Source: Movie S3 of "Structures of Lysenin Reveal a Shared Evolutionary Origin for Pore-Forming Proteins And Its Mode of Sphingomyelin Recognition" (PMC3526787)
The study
The authors determine crystal structures of lysenin, a pore-forming toxin from Eisenia fetida known to interact with the membrane lipid sphingomyelin, and test normal and mutant versions in lipid-binding assays and on living cells.

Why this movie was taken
It is the wild-type case in a set of live-cell films that also includes mutants. Human Jurkat cells in HEPES-buffered saline at 37 °C receive wild-type lysenin (about 1 µg/ml), added about 1 min into the recording. Red is CellMask Orange, a plasma membrane marker; green is SYTOX Green, a nucleic acid dye that cannot cross an intact membrane; red and green overlap looks yellow. Grey is transmitted light (DIC). Single panel, confocal, 63x oil objective. Scans were taken every 13 s, but the file has 25 frames and no clock, so its real frame interval is uncertain. No scale bar.

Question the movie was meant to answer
Do the dye signals and the appearance of the cells change after wild-type lysenin is added, and if so when, where and in how many cells?

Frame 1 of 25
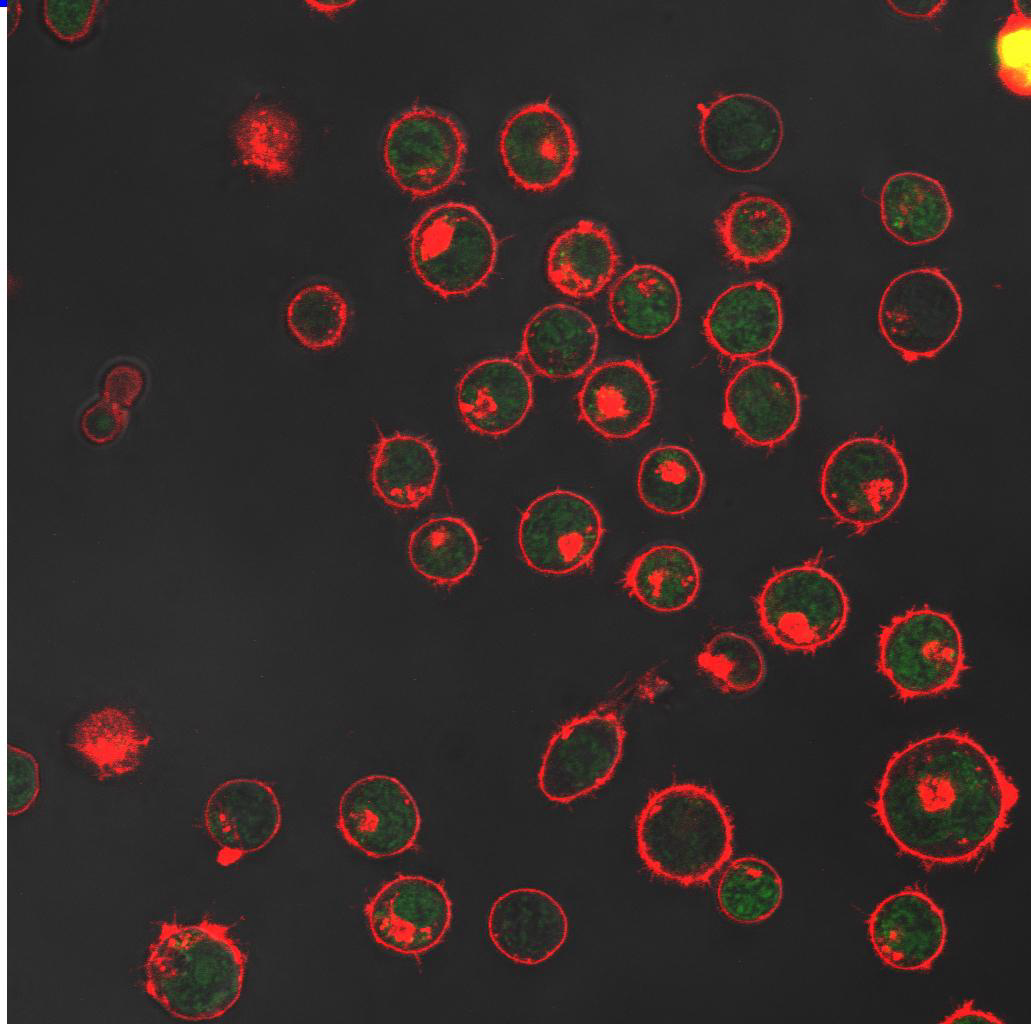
These Jurkat cells, a human T-cell leukaemia line, are each enclosed by a plasma membrane that keeps ions and large polar molecules from crossing freely. Its outer leaflet is rich in sphingomyelin, the lipid lysenin recognises. From other work, lysenin binds as a soluble monomer, assembles into a ring on the membrane and inserts a β-barrel pore a few nanometres wide. The experiment asks whether wild-type toxin breaches this barrier: SYTOX Green should brighten strongly on nucleic acids only once it can enter, while CellMask shows what becomes of the membrane.

At this point, presumably before toxin is added, nearly all cells have intact barriers. CellMask outlines continuous, mostly round surfaces, many bearing the fine microvillus-like projections typical of lymphocytes. Many cells also hold a compact CellMask-positive cluster to one side, probably membrane taken up by endocytosis and gathered in the perinuclear recycling or Golgi region, which suggests active membrane traffic. SYTOX is only faint and mottled inside the cells, perhaps autofluorescence or slight dye uptake. One cell at the field's edge is intensely SYTOX-positive, so it was already permeable, giving an internal reference for a lost barrier. A shrunken two-lobed body away from the cluster may be a dying cell, though its SYTOX remains low.

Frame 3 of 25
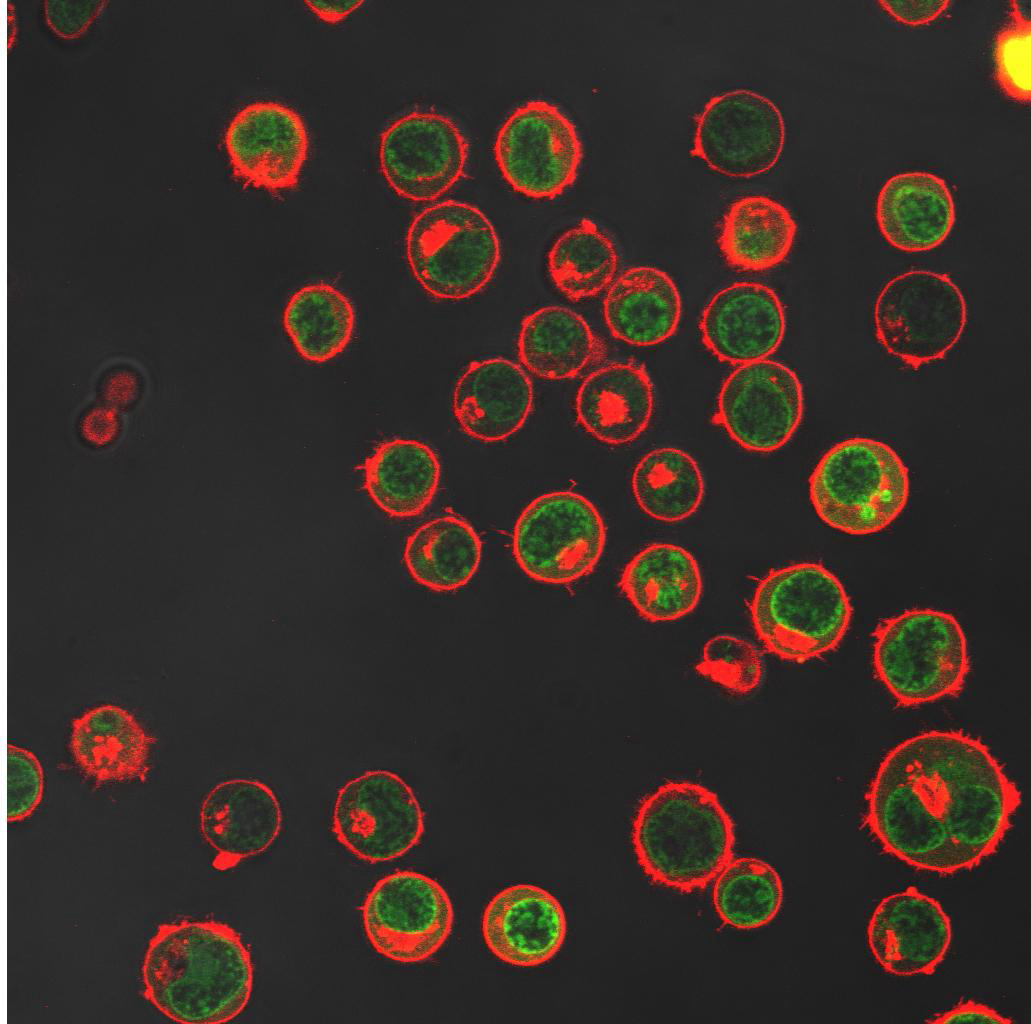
Many of the Jurkat cells have begun to lose their permeability barrier, probably because lysenin has now assembled pores. The loss is abrupt: cells still excluded SYTOX one frame ago, but now many nuclei stand out, often brightest at the rim, as expected if incoming dye first binds chromatin near the nuclear envelope. A focus shift may help reveal nuclei, but cannot easily explain the lower-field cell that was nearly SYTOX-free and is now among the brightest.

In the most affected cells, CellMask also spreads through the cytoplasm, probably reaching internal membranes through the damaged surface; endocytosis would more likely give discrete vesicles. One such cell has lost its projections and looks rounder and slightly larger, consistent with early osmotic swelling. The surface outlines remain continuous, so these cells are leaking rather than bursting. Several neighbours remain dim, perhaps because they bound less toxin or repair better. The elongated cell has left the field, probably dislodged when toxin was added.

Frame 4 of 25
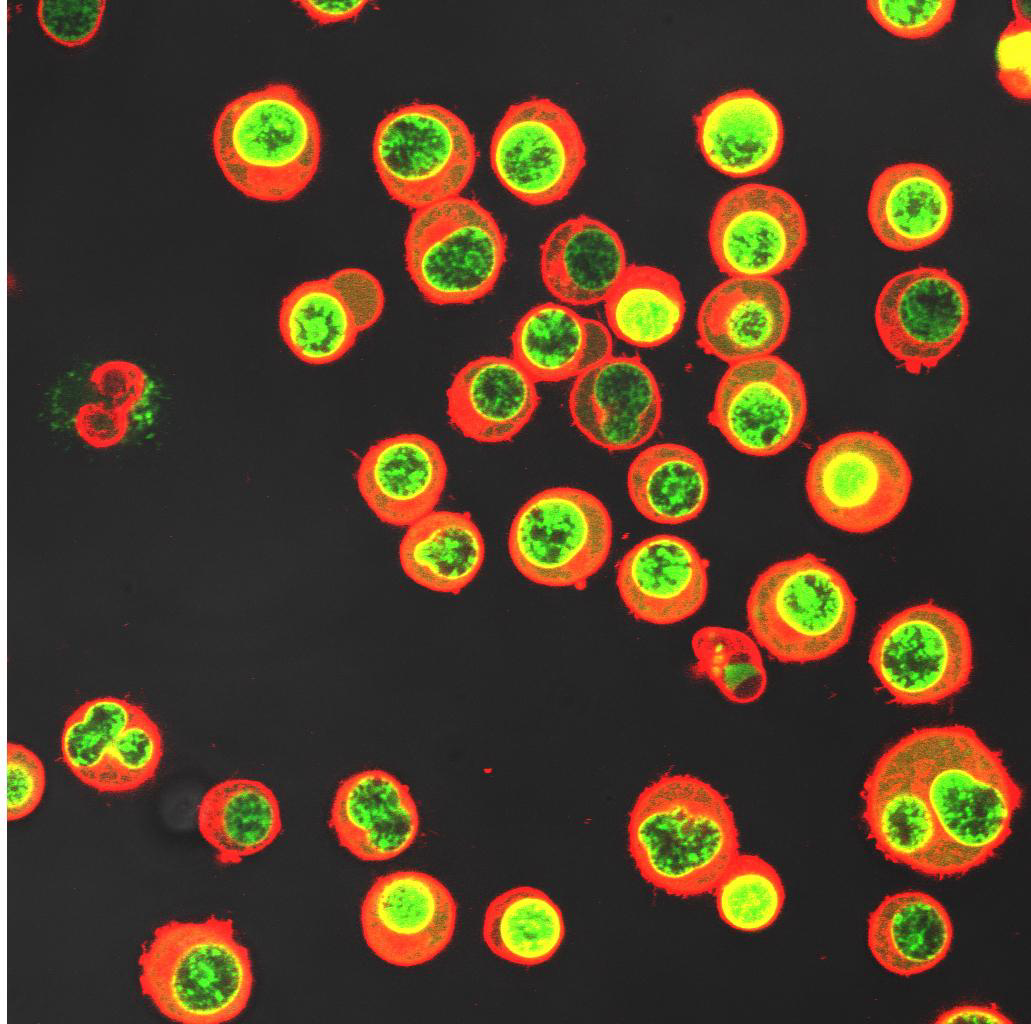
Nearly the whole Jurkat population has now lost its barrier to SYTOX, so wild-type lysenin is acting on almost every cell, with only short differences in timing. The dim cells I called possibly protected were mostly just later: one near the top, almost SYTOX-free a frame ago, now has one of the brightest nuclei. A few nuclei remain dim, but CellMask has spread inside those cells too.

SYTOX resolves clumped chromatin and a bright nuclear edge, and it also glows diffusely in the cytoplasm, where it probably meets RNA on its way to the DNA. CellMask now fills most of the cytoplasm and reaches the nuclear margin, supporting dye access to ER and other internal membranes.

Many cells look modestly larger, and two carry a smooth, nucleus-free bleb. Ion and water entry through the pores would explain both, though a focus shift exaggerates some size changes. Surface projections are shorter, yet most outlines persist: permeabilisation without wholesale rupture. The possible exception is the two-lobed body, which was bare a frame ago and is now ringed by SYTOX-positive granules. It may have begun spilling nucleic acid, although drifting debris could have settled there.

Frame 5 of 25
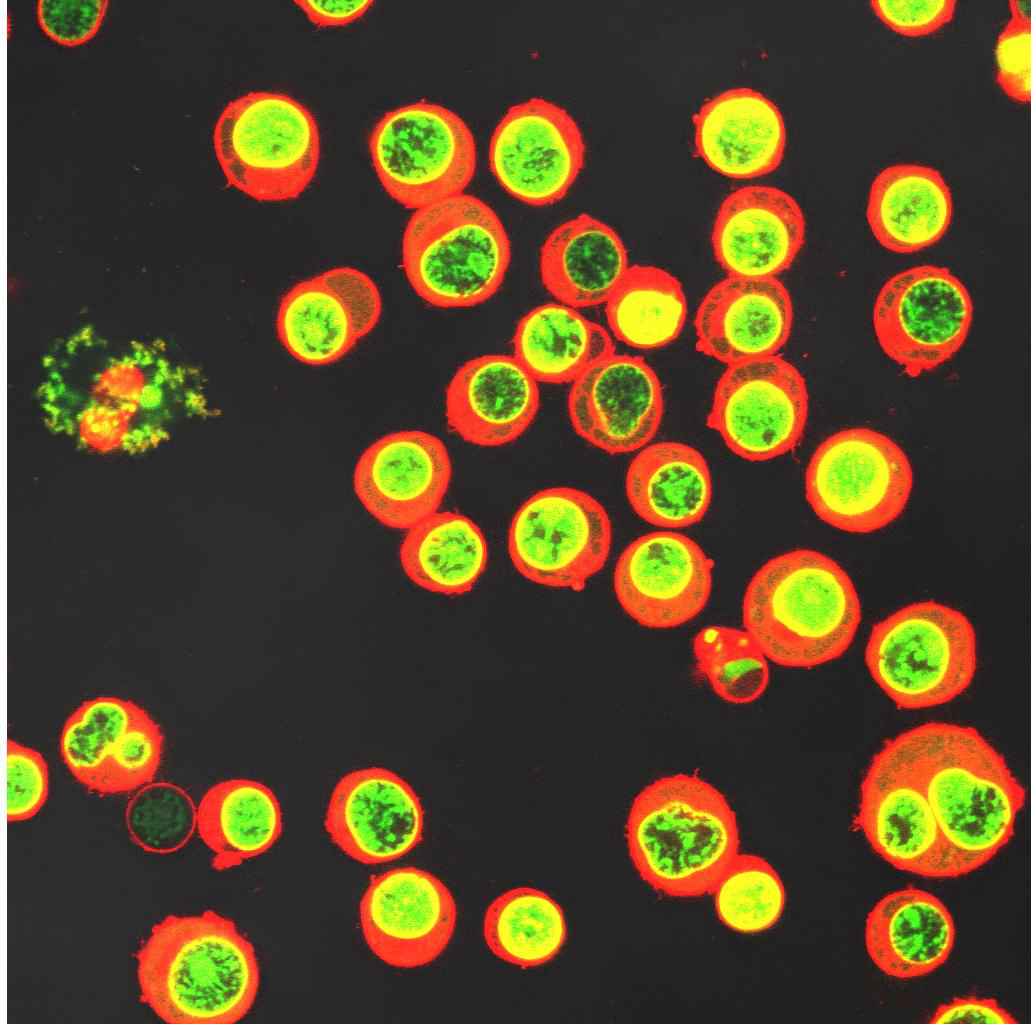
The Jurkat cells remain permeable, SYTOX keeps loading, and most nuclei are now enlarging. Signal spreads from the nuclear rim and chromatin clumps into the formerly dark gaps, while the typical nucleus gains about a tenth in cross-sectional area. Some gain much more: one on the side near the large two-nucleus cell grows by more than half, leaving little cytoplasm on one side. In other systems nuclei swell when the cations that screen chromatin charge are lacking (PMC2762040), so ion exchange through the pores is a likely cause.

Some nuclei also change shape: one in the touching pair loses its notch, and a two-lobed one below becomes a smooth oval. Swelling or loss of cytoskeletal constraint could explain this, though a focus shift could contribute; other lobed nuclei persist. Whole cells enlarge only slightly and keep closed outlines.

A newcomer, probably settling from above where a faint DIC shadow lay, has a thin CellMask outline and little SYTOX, so it probably still has its barrier.

Around the two-lobed body the halo expands several-fold and its granules now also carry CellMask, so the debris probably includes membrane. SYTOX-positive spots appear over the body itself, more in one lobe, and a round SYTOX-bright body lies against it. This is the field's best candidate for a rupture.

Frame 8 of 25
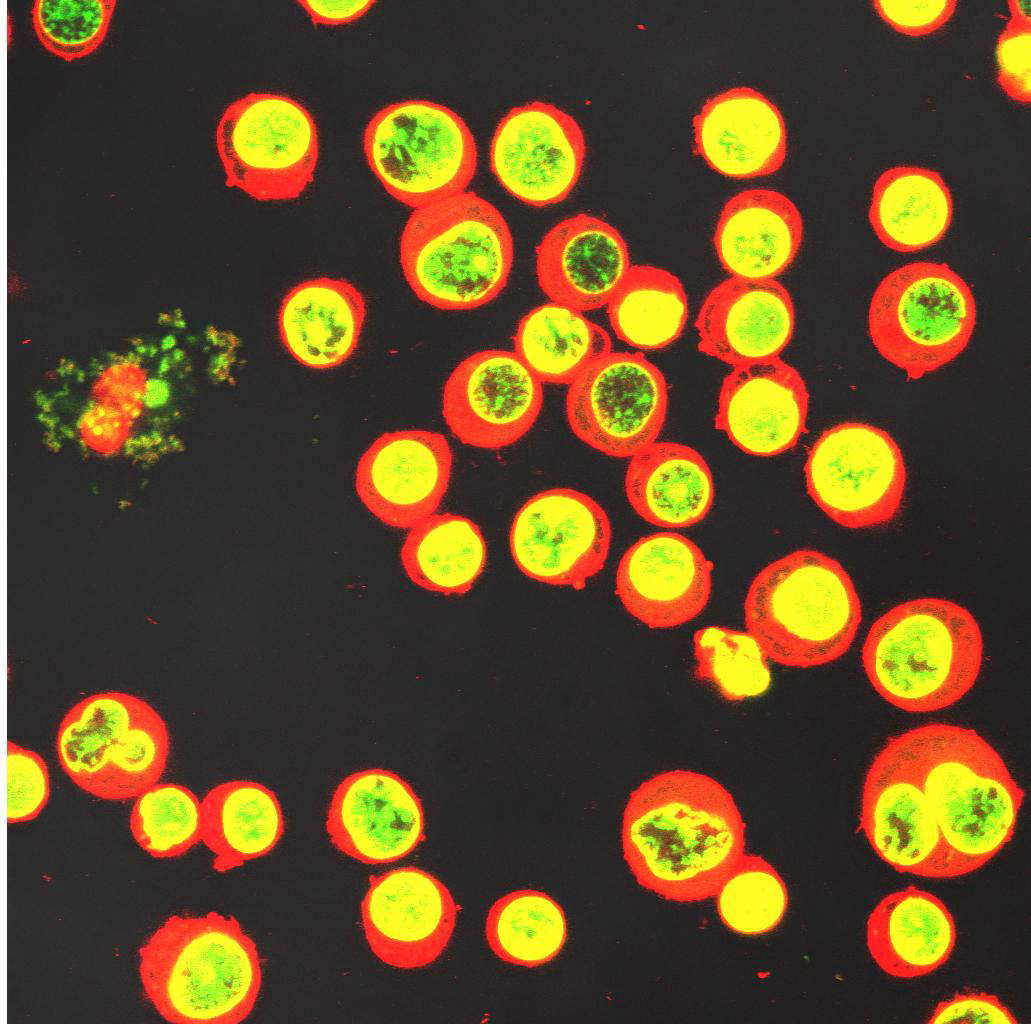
The last holdouts are now being breached. The newcomer keeps its thin CellMask outline and excludes SYTOX for one more frame, then loses its barrier within a single frame interval. SYTOX first appears graded across its nucleus, stronger on one side, as if dye entered mainly through a local patch of pores; a frame later the nucleus is filled. CellMask floods its cytoplasm at the same step, supporting one breach admitting both dyes, and the cell barely enlarges.

The small fragmented body beside a large cell, whose SYTOX had been largely a crescent, perhaps capped apoptotic chromatin, also lights up almost throughout in one step.

Elsewhere loading is gradual. Most nuclei keep filling and enlarging, typically to about a quarter more area than when first labelled, while the diffuse SYTOX in the cytoplasm fades by roughly half. Dye may be moving to the higher-affinity DNA, or RNA may be lost or diluted. CellMask signal rises over the nuclei too.

Blebbing is brief: the first smooth bleb shrinks stepwise and disappears, and a cell near the top bulges on one side and rounds up again within about two frames. Retraction or nuclear expansion into the bulge fits better than bursting, though cells may have rolled. Most outlines still persist.

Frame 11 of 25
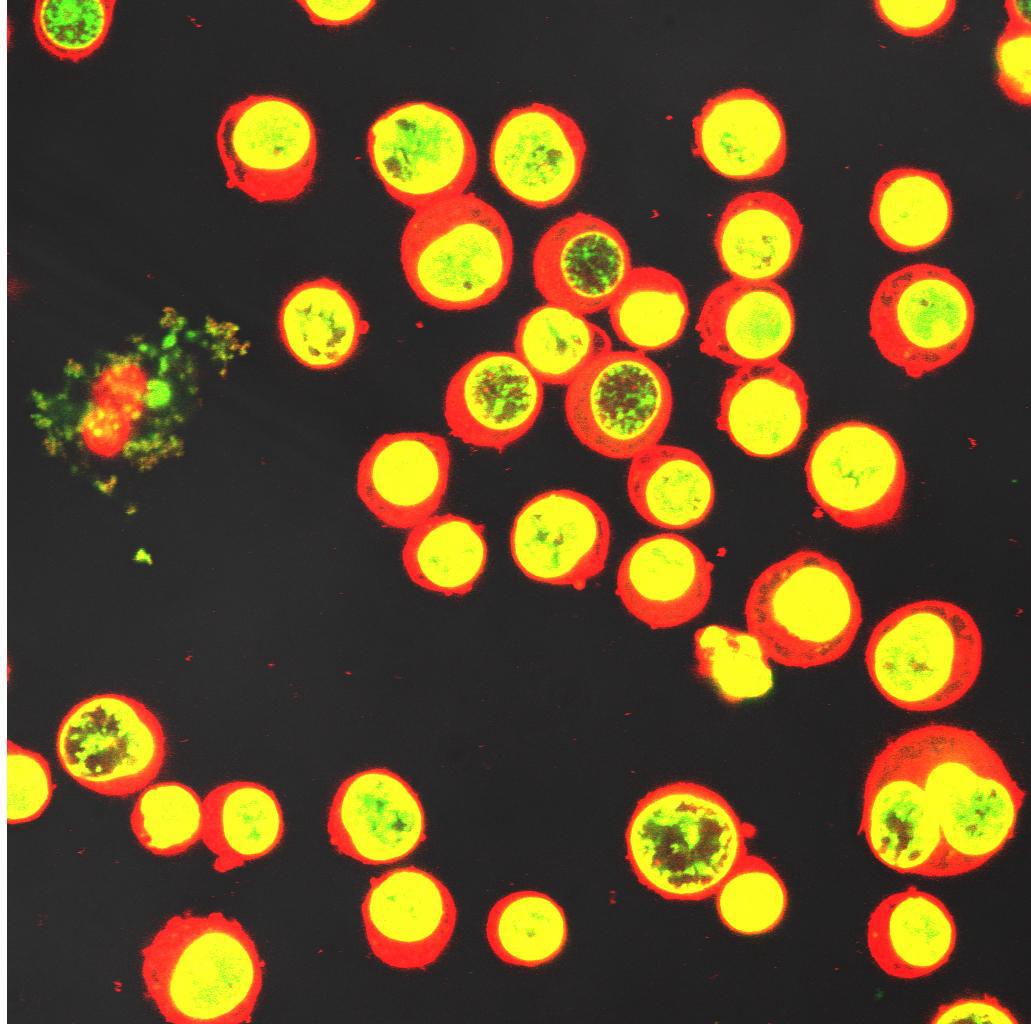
Nuclear swelling now dominates two of the permeabilised Jurkat cells, where the nucleus enlarges and rounds up while the cell does not. A wrinkled nucleus low in the field smooths out, gains nearly half its area mostly within two frames and stays that way, its cytoplasm squeezed to a thin rim. Its cell, if anything, becomes slightly smaller. SYTOX-labelled chromatin lies mainly against the nuclear edge, leaving wide DNA-poor gaps. The three-lobed nucleus across the field merges its lobes over about two frames into one rounded, pear-like outline. Steady neighbours, most of whose nuclei have nearly finished enlarging, argue against the focus shift I considered earlier, although rotation could still contribute to the lobed case.

Probably, ion exchange through the pores and loss of cytoskeletal restraint let water enter the nucleus and unfold its envelope, while the leaky cytoplasm gives up volume.

Elsewhere several patchy nuclei fill in, though a few central ones remain clumped, with little gain in their interiors. Many nuclei are near display saturation, so slower loading may be hidden. Cell outlines persist, still without visible bursting.

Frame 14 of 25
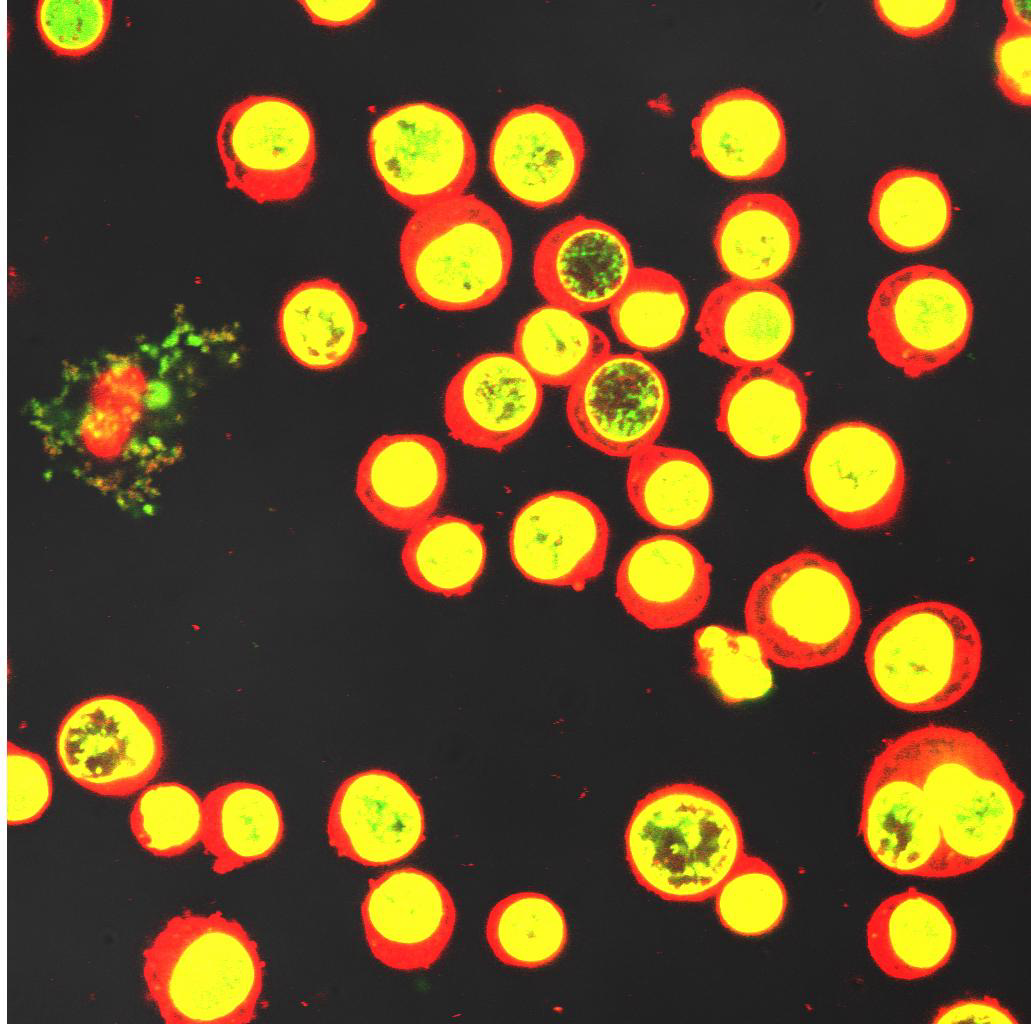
The permeabilised Jurkat cells have entered a slow late phase: no cell visibly bursts, and the remaining change is mostly inside nuclei. Two clumped nuclei in the central cluster now follow the swelling pattern seen earlier, more mildly. Both gain about a fifth in area over successive frames while their cells stay the same size or shrink slightly, so their cytoplasmic rims thin. This supports volume moving between compartments rather than whole-cell swelling, although a small local focus change could add to it. Their interior SYTOX does not rise as they expand and dips slightly, as if the same labelled chromatin were spread through a larger volume. Both keep SYTOX-labelled clumps separated by wide gaps, as does the already swollen nucleus low in the field; the gaps may be chromatin-poor space or DNA that dye has not yet labelled.

Other patchy nuclei still fill in, including the cluster's left member and the cell at the upper edge, suggesting continued dye binding or chromatin loosening. Most others look steady, but near-saturated signal could hide further loading. Surface outlines and short projections persist, so membrane damage remains leaky rather than disruptive.

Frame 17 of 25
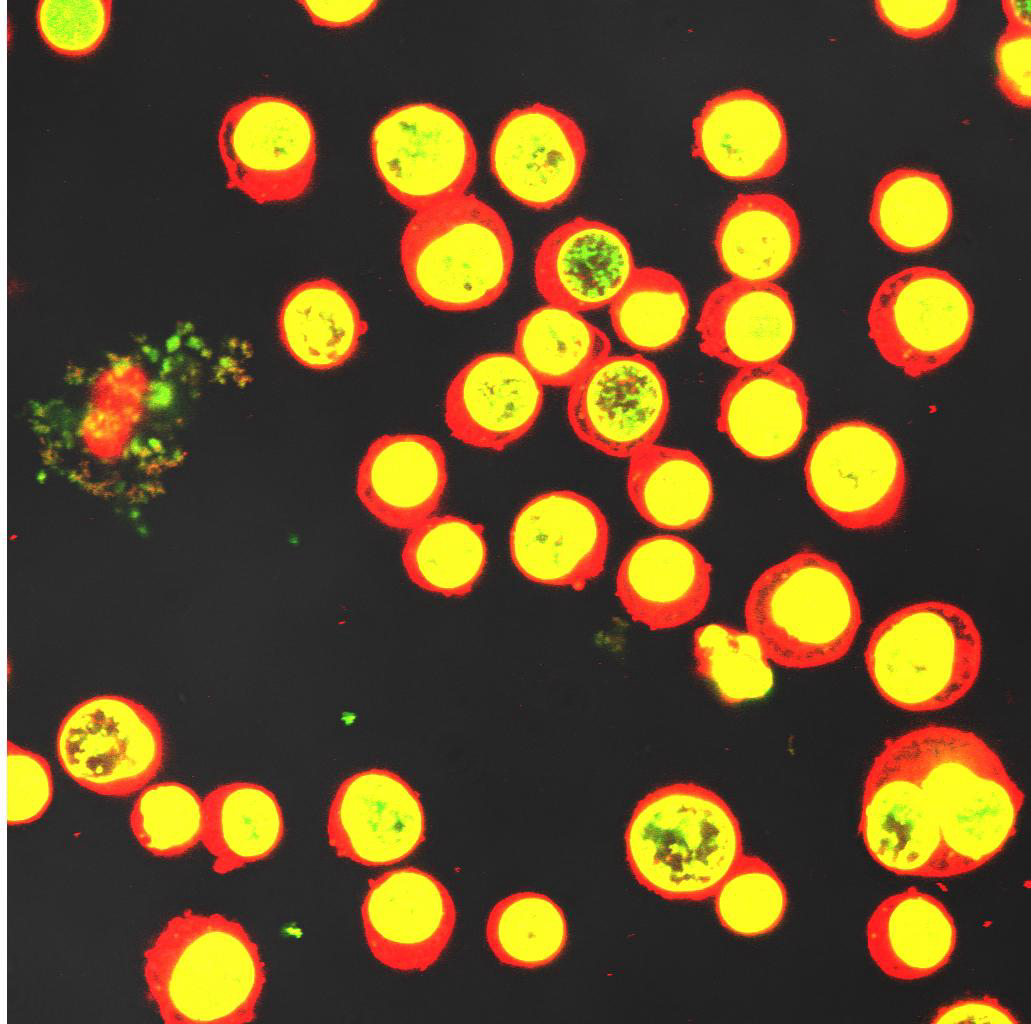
The late phase is now mainly renewed SYTOX binding deep inside the slowest nuclei, rather than new breaches or further swelling. In the two clumped nuclei of the central cluster, which had stopped brightening while they swelled, SYTOX now climbs stepwise through the interior. The upper nucleus holds its size and the lower one draws in slightly. The gaps shrink in both, and their left neighbour also fills in. Many of those gaps therefore held DNA that dye had not yet labelled. Because filling resumed only after the swelling, chromatin loosening or better access across the nuclear envelope probably opened the interior; slow advance behind rim chromatin that captures dye first could add to the delay, but alone would not explain the pause.

The larger gaps in the swollen nucleus low in the field narrow but persist, so some may be truly DNA-poor.

Most other Jurkat cells look steady, with surfaces still continuous. The dual-labelled fragments drifting between them probably broke away from the debris around the two-lobed body, since no nearby cell visibly ruptures.

